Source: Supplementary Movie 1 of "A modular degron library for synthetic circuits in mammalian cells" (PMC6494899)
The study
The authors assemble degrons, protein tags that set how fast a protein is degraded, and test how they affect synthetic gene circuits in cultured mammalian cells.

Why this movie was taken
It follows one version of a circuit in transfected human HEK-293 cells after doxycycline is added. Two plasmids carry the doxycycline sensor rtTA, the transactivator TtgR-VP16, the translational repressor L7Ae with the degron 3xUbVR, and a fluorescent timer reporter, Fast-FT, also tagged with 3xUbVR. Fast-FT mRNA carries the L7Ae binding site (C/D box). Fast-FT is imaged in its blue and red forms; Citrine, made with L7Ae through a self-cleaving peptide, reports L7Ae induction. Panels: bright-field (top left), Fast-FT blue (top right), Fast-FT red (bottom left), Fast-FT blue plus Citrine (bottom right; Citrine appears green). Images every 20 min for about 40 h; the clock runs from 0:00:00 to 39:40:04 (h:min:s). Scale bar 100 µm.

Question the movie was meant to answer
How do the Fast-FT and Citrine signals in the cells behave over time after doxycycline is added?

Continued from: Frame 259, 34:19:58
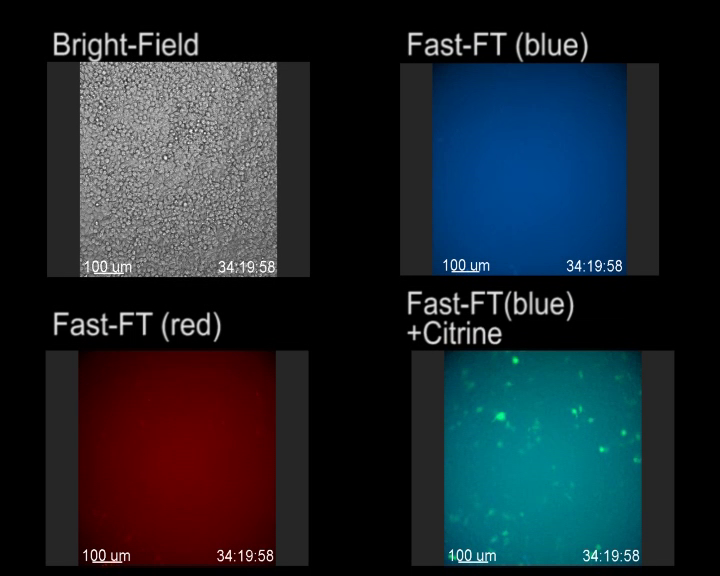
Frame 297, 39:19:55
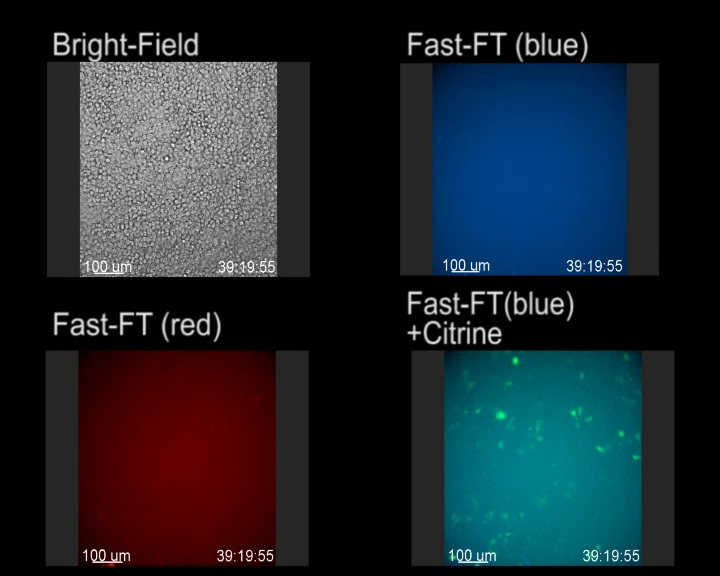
The circuit largely stays in its repressor-on, reporter-off state: no Fast-FT pulse restarts in the earlier responders, while most Citrine-positive cells stay bright. Citrine is stable enough that its persistence still cannot show how much L7Ae remains. The cells holding it are alive and motile: those near the second responder's former position spread into branched shapes, another toward that edge elongates, and the bright cell beside the pair's position shrinks slightly.

A cell at the lower margin shows red Fast-FT from about 36:00 through 39:19. It has probably moved back into view, as red alone implies protein made hours earlier. Its signal lasts about as long as the pair's red took to fade but does not clearly decline, so some synthesis may continue, although its blue is uncertain at this edge.

Across the movie, then, Fast-FT appears as unsynchronized pulses and Citrine as a mostly later, lasting signal. The main Fast-FT cells mostly ended their pulses with Citrine at the same position, which supports L7Ae repression. The delay between the two varied, and the edge cell held both for many hours.

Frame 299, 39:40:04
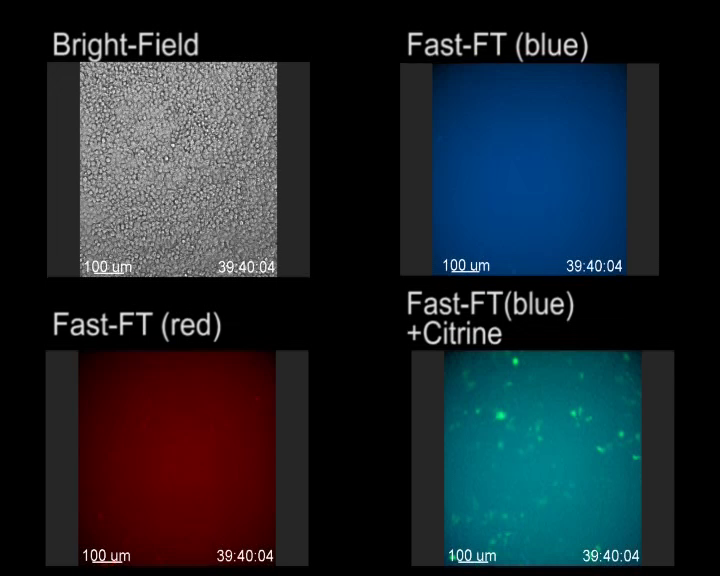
The circuit ends the movie in its late state, with little detectable Fast-FT and Citrine almost unchanged in scattered cells. The cell at the lower margin loses its clear red Fast-FT within these last 20 minutes. Mature protein in the first responder's pair took hours to fade, so this cell has more likely moved out of view than cleared its whole pool. Whether it was still making Fast-FT therefore cannot be tested. A few red specks elsewhere sit at the detection limit and could be residual protein or autofluorescence.

Citrine-positive cells keep their shapes and brightness, including the branched ones near the second responder's former position. The monolayer remains dense and shows no visible change.

With no pulse restarting in the earlier responders, lasting repression is the likely state. Plasmid dilution or reduced transcription would also lower Fast-FT, but in the study's companion movies without an active L7Ae arm Fast-FT stays bright to the end, so neither is likely to be the main cause.

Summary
Doxycycline lets rtTA transcribe both Fast-FT and TtgR-VP16, and TtgR-VP16 then drives L7Ae with Citrine. Repression of Fast-FT translation therefore lags behind its synthesis, while 3xUbVR drives removal of Fast-FT already made. HEK-293 cells showed no clear Fast-FT at time zero. Three responded by 1 h, the second responder slightly ahead, and the lower one divided between 3:39 and 3:59. Faint red, matured Fast-FT followed by 3:39. The second responder lost its blue form between about 4:39 and 6:19 as Citrine became distinct there, and the lower daughters faded by about 13:40 as weak Citrine emerged in them. The first responder, a probable cell pair after about 6:00, stayed blue until about 16:40, gained weak Citrine from about 19:20, and lost blue and most of its red by 26:00. A late starter ran from about 9 h to 32 h in blue, gained Citrine by about 23 h, and kept red about two hours longer. Citrine spread and brightened from about 6 h and persisted to 39:40, when almost no Fast-FT remained. The monolayer stayed intact and grew denser.

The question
Fast-FT appears in a few cells as unsynchronized single pulses lasting roughly 6 to 25 h, its red form trailing the blue. Summed over the field, blue is highest at about 8 h and red at about 18 h, while Citrine rises in more cells and stays high. Frames 3:59:58 (Fast-FT bright, Citrine faint), 15:39:53 (both present, mostly in different cells) and 28:59:56 to 39:40:04 (Fast-FT nearly gone, Citrine persistent) show this. The movie clearly answers how the signals behave over time. That L7Ae ends the pulses is supported but not proven by this movie alone, since Citrine sits with most fading cells but sometimes becomes visible only after the fall begins. The study's companion movies help: without L7Ae (Movie 3), or with L7Ae but no TtgR-VP16 to drive it (Movie 4), Fast-FT does not pulse across the field. Blue holds a plateau and red builds to a high level by about 40 h, so dilution or falling transcription alone is unlikely to end the pulses. With UbM-tagged L7Ae (Movie 2) Citrine rises, yet no cell became clearly blue. Each is one field with few cells, and none tests untagged Fast-FT, so the degron's own contribution stays open.

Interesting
The edge cell gained Citrine and Fast-FT together from about 3 to 4 h and held both until its blue began to fade around 15 h, while many Citrine-positive cells never showed clear Fast-FT. Unequal plasmid delivery could set pulse length through the reporter-to-repressor ratio, with repression winning only when L7Ae exceeds its mRNA targets. I am moderately confident, since weak signals may be missed. Constitutive markers on each plasmid, or a single integrated construct, would test this.

The first responder's red pool stayed bright while fed by blue protein, then halved about every two hours. High expression may strain degradation and let Fast-FT mature, as red also builds up in the repressor-free movie. My confidence is low, because spreading and division also dim cells, the brightest signals are clipped, and violet light can convert blue Fast-FT to red (PMC8952768). Translation block with and without a proteasome inhibitor, across expression levels, would measure clearance.

The two daughters of the lower responder stayed fluorescent and faded over similar hours, so siblings may inherit circuit timing with their shared plasmids and proteins. This is one lineage, so I am unsure. Tracking many sister pairs with a nuclear marker, against unrelated pairs, would show whether pulse endings correlate and how far division dilutes the circuit.

